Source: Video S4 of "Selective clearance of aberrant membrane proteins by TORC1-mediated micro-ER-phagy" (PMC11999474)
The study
The authors ask how budding yeast handle misfolded or excess membrane proteins of the endoplasmic reticulum (ER) during normal growth and under nutritional, ER and heat stress.

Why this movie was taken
It looks closely at one cell from live 3D confocal imaging. The cells are doa10Δ atg1Δ, lacking an ER ubiquitin ligase and a core macro-autophagy protein, about 30 min after adding rapamycin (200 nM), which mimics starvation. Green: Deg1-Vma12-GFP, a misfolded ER membrane protein that builds up in doa10Δ cells. Magenta: FM4-64, vacuole (lysosome) membrane. One 3D reconstruction is shown at three time points 5 s apart (printed frames 10 to 12, 0 to 10 s), alternating with and without green. The thin green outline is not explained; it is probably part of the rendering. Scale bar 2 µm.

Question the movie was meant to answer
Over these 10 s, do the vacuole membrane's shape and the position of the GFP-tagged protein relative to it change, and if so how?

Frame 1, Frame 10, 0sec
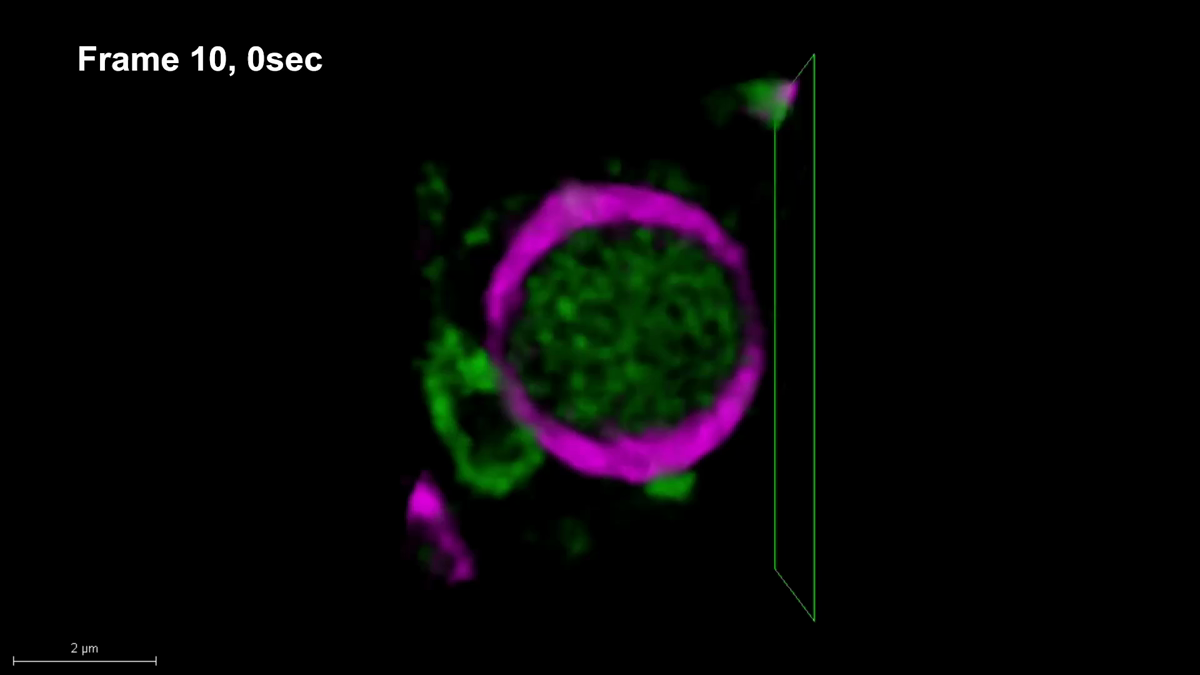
The budding yeast vacuole, its lysosome, is holding GFP signal in its lumen while the ER beside it still carries the membrane protein that GFP was fused to. Deg1-Vma12-GFP is a misfolded ER membrane protein that Doa10 normally ubiquitinates for proteasomal destruction; without Doa10 it accumulates. Rapamycin inhibits TORC1, mimicking starvation and promoting autophagy, but loss of Atg1 blocks the macroautophagy route. The remaining question is whether ER can enter directly, by the vacuole membrane bending around it and pinching inward (microautophagy).

FM4-64 outlines one large, nearly round vacuole about 4 µm across, with no clear inward fold yet. The GFP-tagged protein marks a ring pressed against it, probably the nuclear envelope, whose dark centre would be the nucleus; the contact resembles a nucleus-vacuole junction. Smaller patches, probably peripheral ER, lie around the vacuole, one touching its membrane. On the side away from that patch, a pale spot in the membrane shows GFP overlapping FM4-64, which could be ER in contact or merely overlap in the 3D view.

The diffuse, mottled luminal GFP may be quite recent. In a companion movie of this cell, whose tenth time point is this one, the lumen starts nearly dark beside a bright nuclear envelope and gains signal over the nine earlier time points (about 45 s at 5 s steps) while the ER fades. GFP resists vacuolar proteases, so freed GFP would persist there. Changing display levels could exaggerate the rise, and one time point cannot show the route of entry.

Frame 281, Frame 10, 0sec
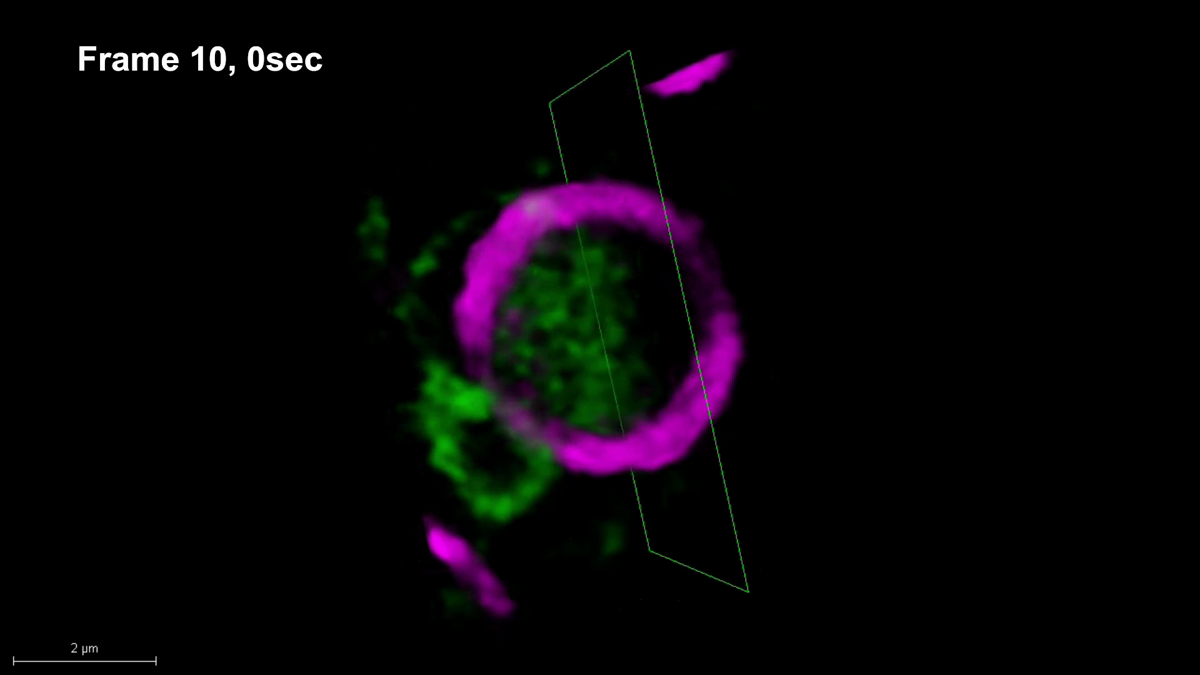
The cell has not advanced in time: this is the same instant, with the reconstruction turned and the GFP channel progressively cut away, so luminal GFP missing from one half of the vacuole, like the vanished ER patch on its far side, is not degradation or movement.

The tilted view does test the contacts. The probable nuclear envelope still abuts the vacuole where FM4-64 is weak, consistent with a nucleus-vacuole junction. The pale spot keeps its place in the vacuole membrane as the view turns and returns when its GFP is restored, making a chance overlap less likely and ER lying on or in that membrane more likely, although the two could still be blurred together at this resolution.

With GFP hidden, the vacuole is largely empty of FM4-64 and shows no clear inward fold. Faint FM4-64 specks inside, toward the nucleus, may be obliquely seen wall or small internal membranes. Uptake therefore remains unshown; later time points must test it.

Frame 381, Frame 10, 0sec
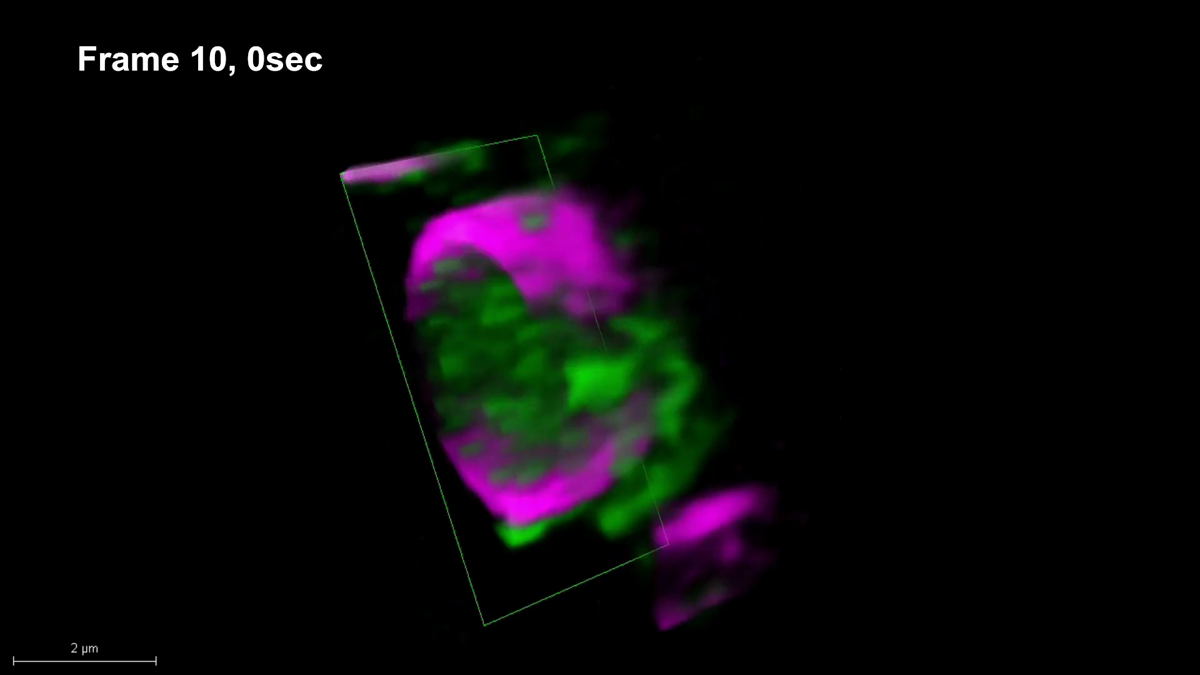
The cell is still at the same instant: restoring GFP and turning the reconstruction to its far side reveals the three-dimensional arrangement, not protein delivery or vacuole collapse. The vacuole's open, arched face is probably where the imaged volume ends, not a ruptured membrane.

Luminal GFP again reaches across the vacuole and persists through the turn, supporting signal within the lumen rather than ER merely lying above it. The ER patch returns against the outer membrane. The brightest part of the probable nuclear envelope faces a stretch of weak FM4-64, so its apparent position inside the vacuole here is likely projection through that gap.

From this side, a small GFP patch sits within the FM4-64-labelled wall, probably the earlier pale spot seen from outside. That fits ER pressed into or against the membrane, a plausible microautophagy site. However, no closed membrane surrounds it, and axial blurring could exaggerate the contact, so uptake remains unproven.

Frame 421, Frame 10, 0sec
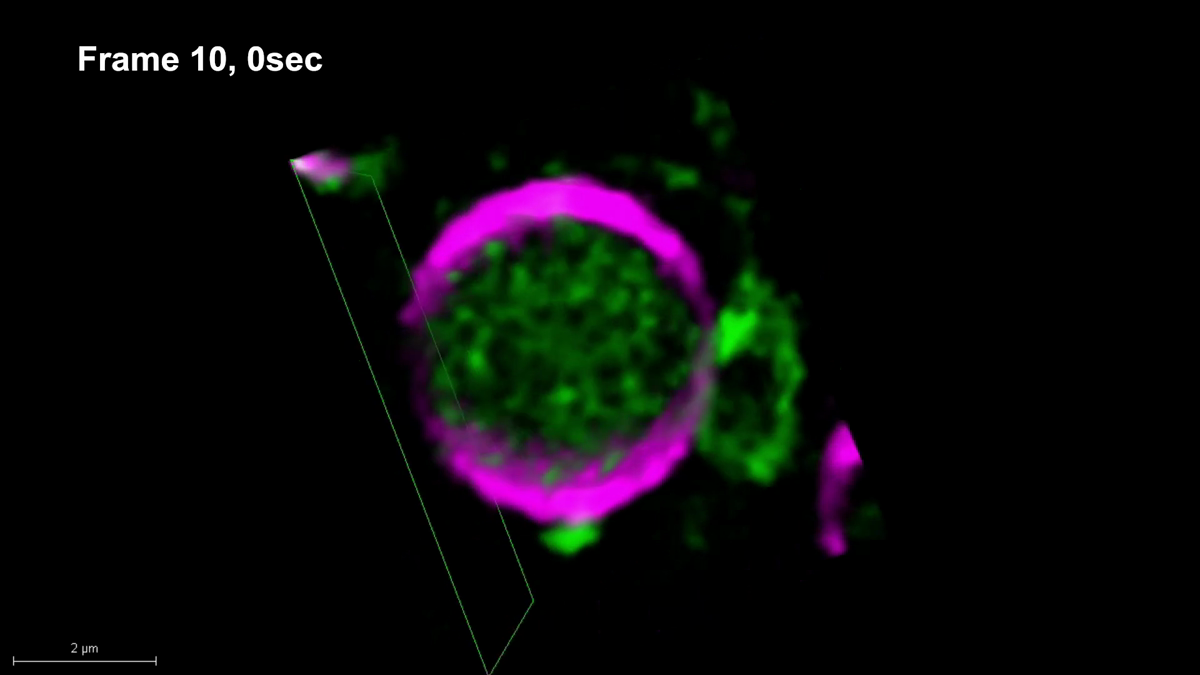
The cell is still at its starting instant, and turning the reconstruction face-on settles where the brightest Deg1-Vma12-GFP lies: outside the vacuole, wedged where the probable nuclear envelope meets the FM4-64-labelled membrane. This confirms that its earlier appearance inside the lumen was projection, so it should not be counted as ER being taken up.

The probable nuclear envelope flattens along the vacuole around a dark nuclear interior, and FM4-64 is thin and pale along that contact. That fits a nucleus-vacuole junction, where the two membranes are tethered, although overlap of the two signals could also give the pallor. The bright patch may be misfolded protein concentrated in the ER membrane there, or simply stacked ER.

The vacuole remains round, with no inward fold at the junction or beside the separate ER patch touching its outer surface. Dimmer, mottled GFP fills the lumen, again consistent with earlier delivery, but no uptake is visible.

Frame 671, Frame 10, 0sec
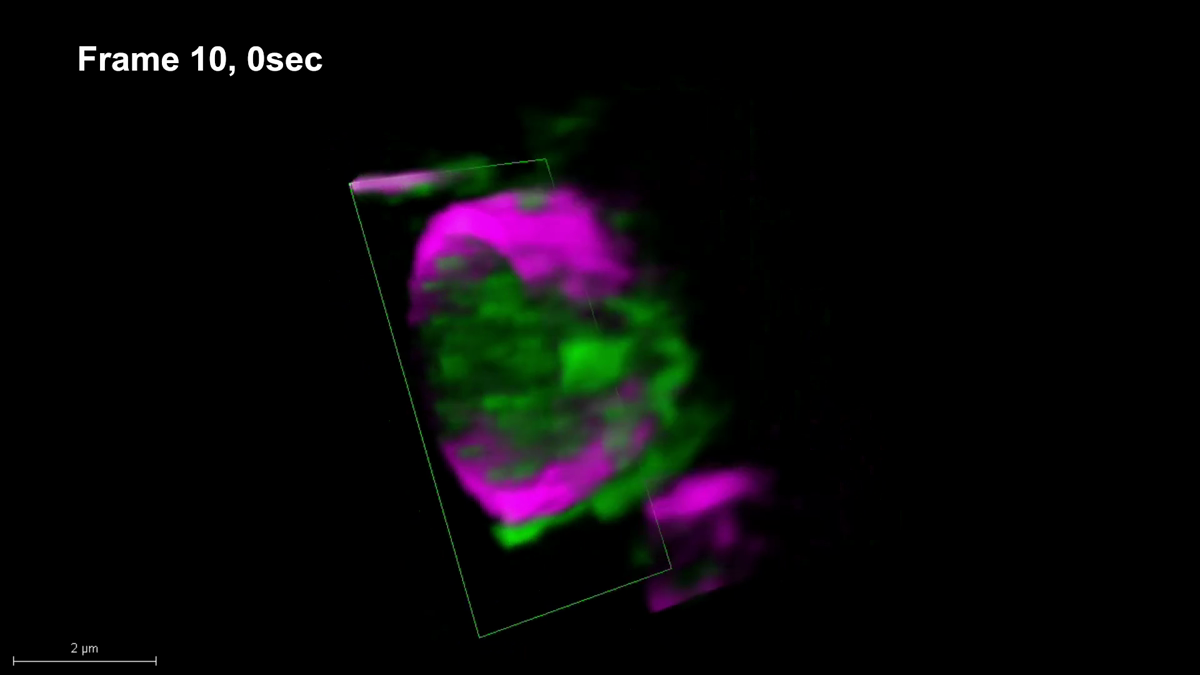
The cell is still at its starting instant, so nothing has been delivered or degraded; GFP disappears and returns only because its channel is cut away and restored. Without GFP, the vacuole shows a continuous FM4-64 outline with no inward fold, even beside the probable nuclear envelope. The membrane there looks thin but unbroken, and its pallor disappears with the GFP. This corrects my earlier idea of a gap: the pallor came from overlapping signals, as expected where ER and vacuole membranes lie closer than light microscopy can separate.

The outline is not perfectly smooth. Beneath the ER patch on the flank the vacuole membrane peaks outward by roughly 0.1 µm, toward the patch, and it keeps this shape with GFP hidden. A membrane pulled toward tethered ER would look like this; microautophagy needs the opposite bend.

The lumen is largely free of FM4-64, so its mottled GFP lacks visible surrounding vacuole membrane. That fits GFP already freed by digestion, although small or weakly stained vesicles could be missed. In the tilted view, the ER patch extends as a strip along the vacuole toward the nuclear envelope. It may be a sheet or tubule hugging the vacuole, although axial blur would lengthen it. Uptake is still not visible.

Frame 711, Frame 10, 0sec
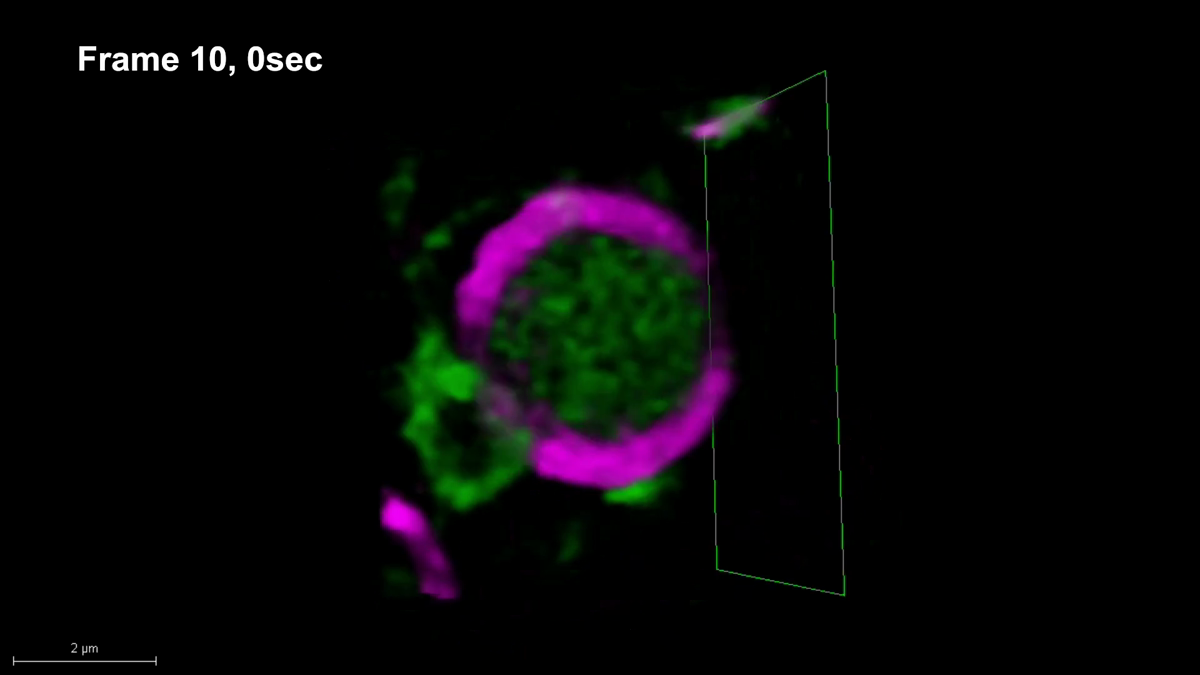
The cell is still at its starting instant, so the vacuole has neither moved nor taken anything up; the turn completes the baseline for the later time points. Face-on again, FM4-64 traces a round vacuole with no inward fold. The brightest Deg1-Vma12-GFP still lies outside, at the corner where the probable nuclear envelope meets the vacuole, and the separate ER patch remains against the outer surface.

Seen edge-on, both the bright patch and the luminal GFP stretch into streaks through the depth. The mottling therefore need not mean separate bodies in the lumen: dispersed GFP, made uneven by noise and axial blur, would fit as well. The patch could likewise be an ER sheet or a smaller blurred spot.

The faint FM4-64 specks just inside the nucleus-facing wall recur, but they blend with that wall as the view tilts, so they are probably sloping membrane rather than internal vesicles. The vacuole's ends appear cut off, so a fold there could be missed.

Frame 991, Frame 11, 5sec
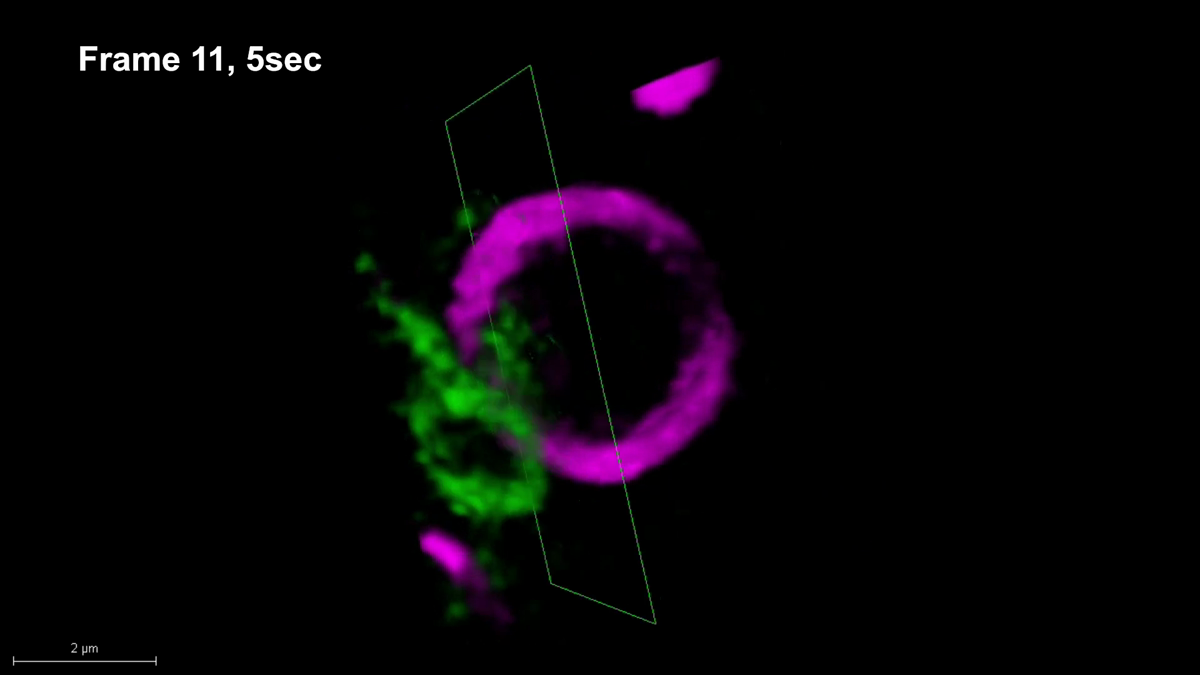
Five seconds on, the ER around the vacuole has moved, but the vacuole shows no sign of engulfing it. The ER patch on the flank has shifted by about 0.85 µm along the membrane toward the nuclear side while the vacuole itself has stayed put; it remains outside. A tubule or sheet sliding along the vacuole could move this far in 5 s, although a different ER element could have taken its place. Near the earlier pale spot, a GFP patch now sits mainly on the outer surface, favouring contact there over uptake.

A strand of ER now runs from the nuclear envelope along the vacuole's flank, where only faint patches were visible at 0 s. A companion movie of this cell shows brighter ER extending from the nuclear envelope there before 0 s, so the strand was more likely dim or out of focus than newly grown.

With GFP hidden, FM4-64 still traces a round outline with no clear inward fold, and the faint specks inside the nucleus-facing wall show no enclosed GFP. Luminal GFP, where not cut away, looks about 1.7 times brighter and the strand brighter still, but the nuclear envelope does not. Uniform display gain therefore cannot explain everything. Focus or non-linear display could, and so could added luminal GFP; this pair of time points cannot tell.

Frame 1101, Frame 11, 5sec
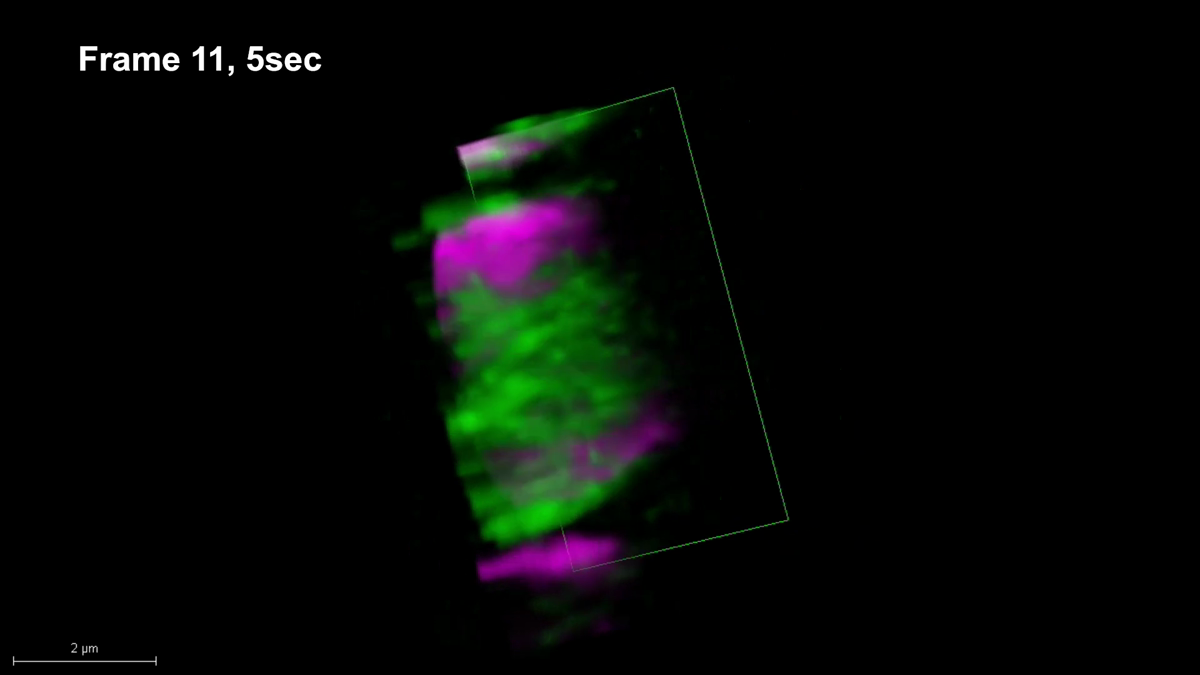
The cell is still at the 5 s instant, so the GFP spreading back across the vacuole is its channel being restored, not protein being delivered. Fully restored, the signal fills the lumen fairly evenly, with no brighter body beside the nuclear envelope or under either ER patch. Turned edge-on, its mottling again draws out into streaks through the depth. Both features fit GFP already freed and dispersed by earlier digestion better than ER fragments just pinched in.

The ER patch beyond the nuclear envelope lies flat on the vacuole's outer surface, probably cortical ER squeezed between vacuole and plasma membrane. The patch at the earlier pale spot also sits mostly outside, overlapping the FM4-64 only along its inner edge, which again favours contact over engulfment.

Where the nuclear envelope presses on the vacuole, FM4-64 is thin and blends with GFP. The edge-on view blurs them together, so it cannot rule out a small fold there.

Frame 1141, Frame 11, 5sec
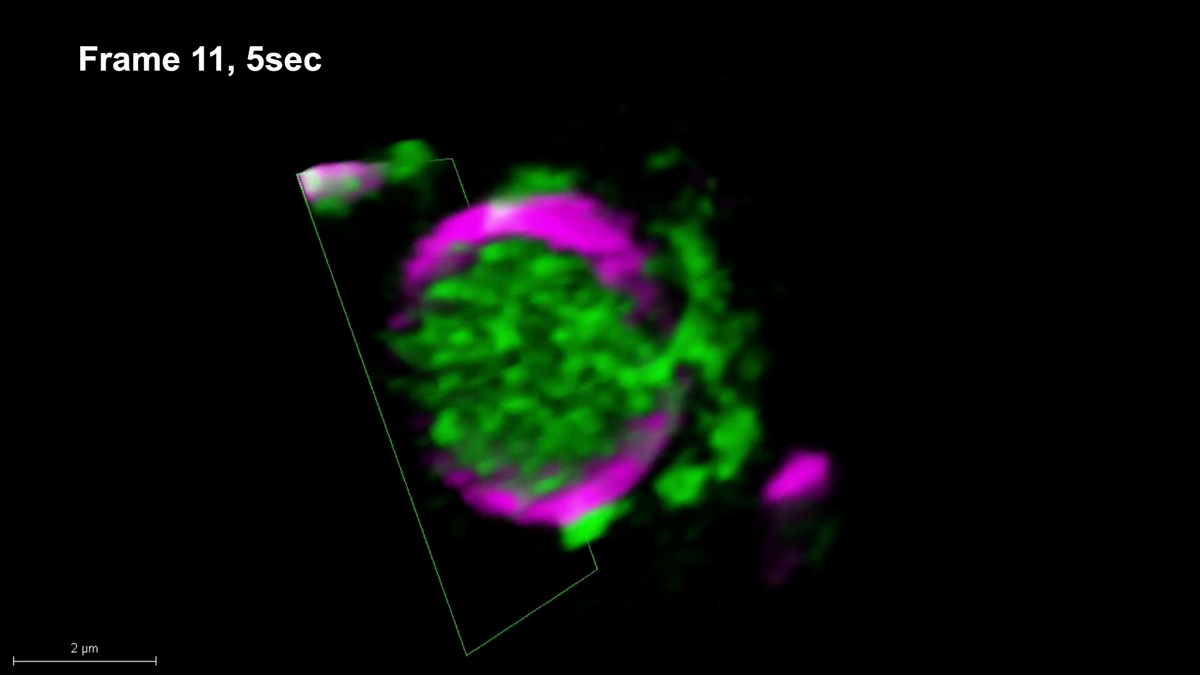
The cell is still at the 5 s instant, but the turn to face-on exposes the best candidate so far for ER entering the vacuole. A bright arm of Deg1-Vma12-GFP leaves the probable nuclear envelope and crosses the line of the vacuole membrane, ending roughly half a micrometre inside, where it merges with the luminal signal. FM4-64 fades on both sides of the crossing. The arm keeps its place as the view tilts, so simple projection is less likely. This corrects my last note, which saw no brighter body beside the nuclear envelope.

In microautophagy the vacuole membrane should line such an intrusion. No FM4-64 sleeve is visible, though strong GFP could mask it, as it did in the apparent gap at 0 s. A fold is therefore plausible but unproven; the GFP-free view is the test.

By contrast, the ER patches at the pale spot and on the opposite flank remain outside the vacuole, touching its surface. Luminal GFP elsewhere stays dispersed, consistent with earlier delivery.

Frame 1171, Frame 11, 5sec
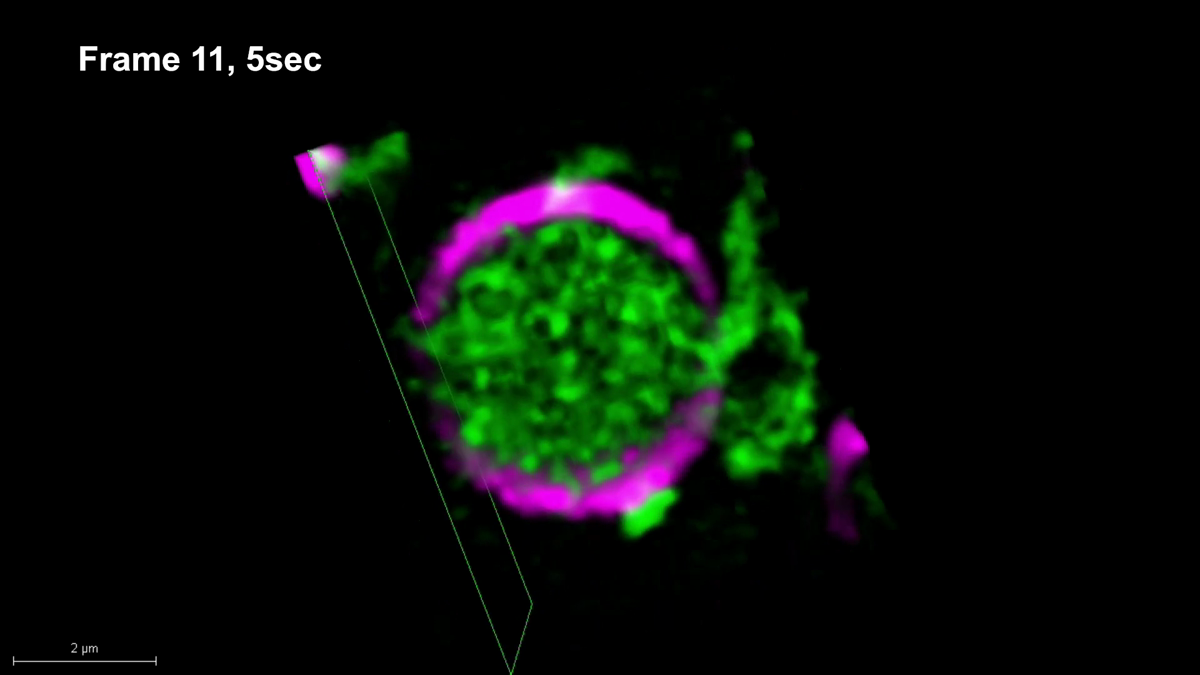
The cell is still at the 5 s instant, but the nearly face-on view weakens the case for ER entering the vacuole. The brightest Deg1-Vma12-GFP near the crossing now lies at or just outside the vacuole membrane, where the probable nuclear envelope and the ER strand meet. Only a thin strand, about half a micrometre long and no brighter than the luminal mottling, continues inside. My last note therefore overstated the arm: depth blur probably thickened it. A narrow inward fold remains possible, but luminal GFP abutting a nucleus-vacuole junction would look similar.

FM4-64 again fades where GFP is strong, and no sleeve lines the inner strand. The ER strand diverges from the vacuole beyond the junction, so its contact there is local. Along the opposite flank, a small GFP spot sits among FM4-64 specks on the wall's inner edge, which could be a shallow fold or merely sloping membrane. The GFP-free view must decide both sites.

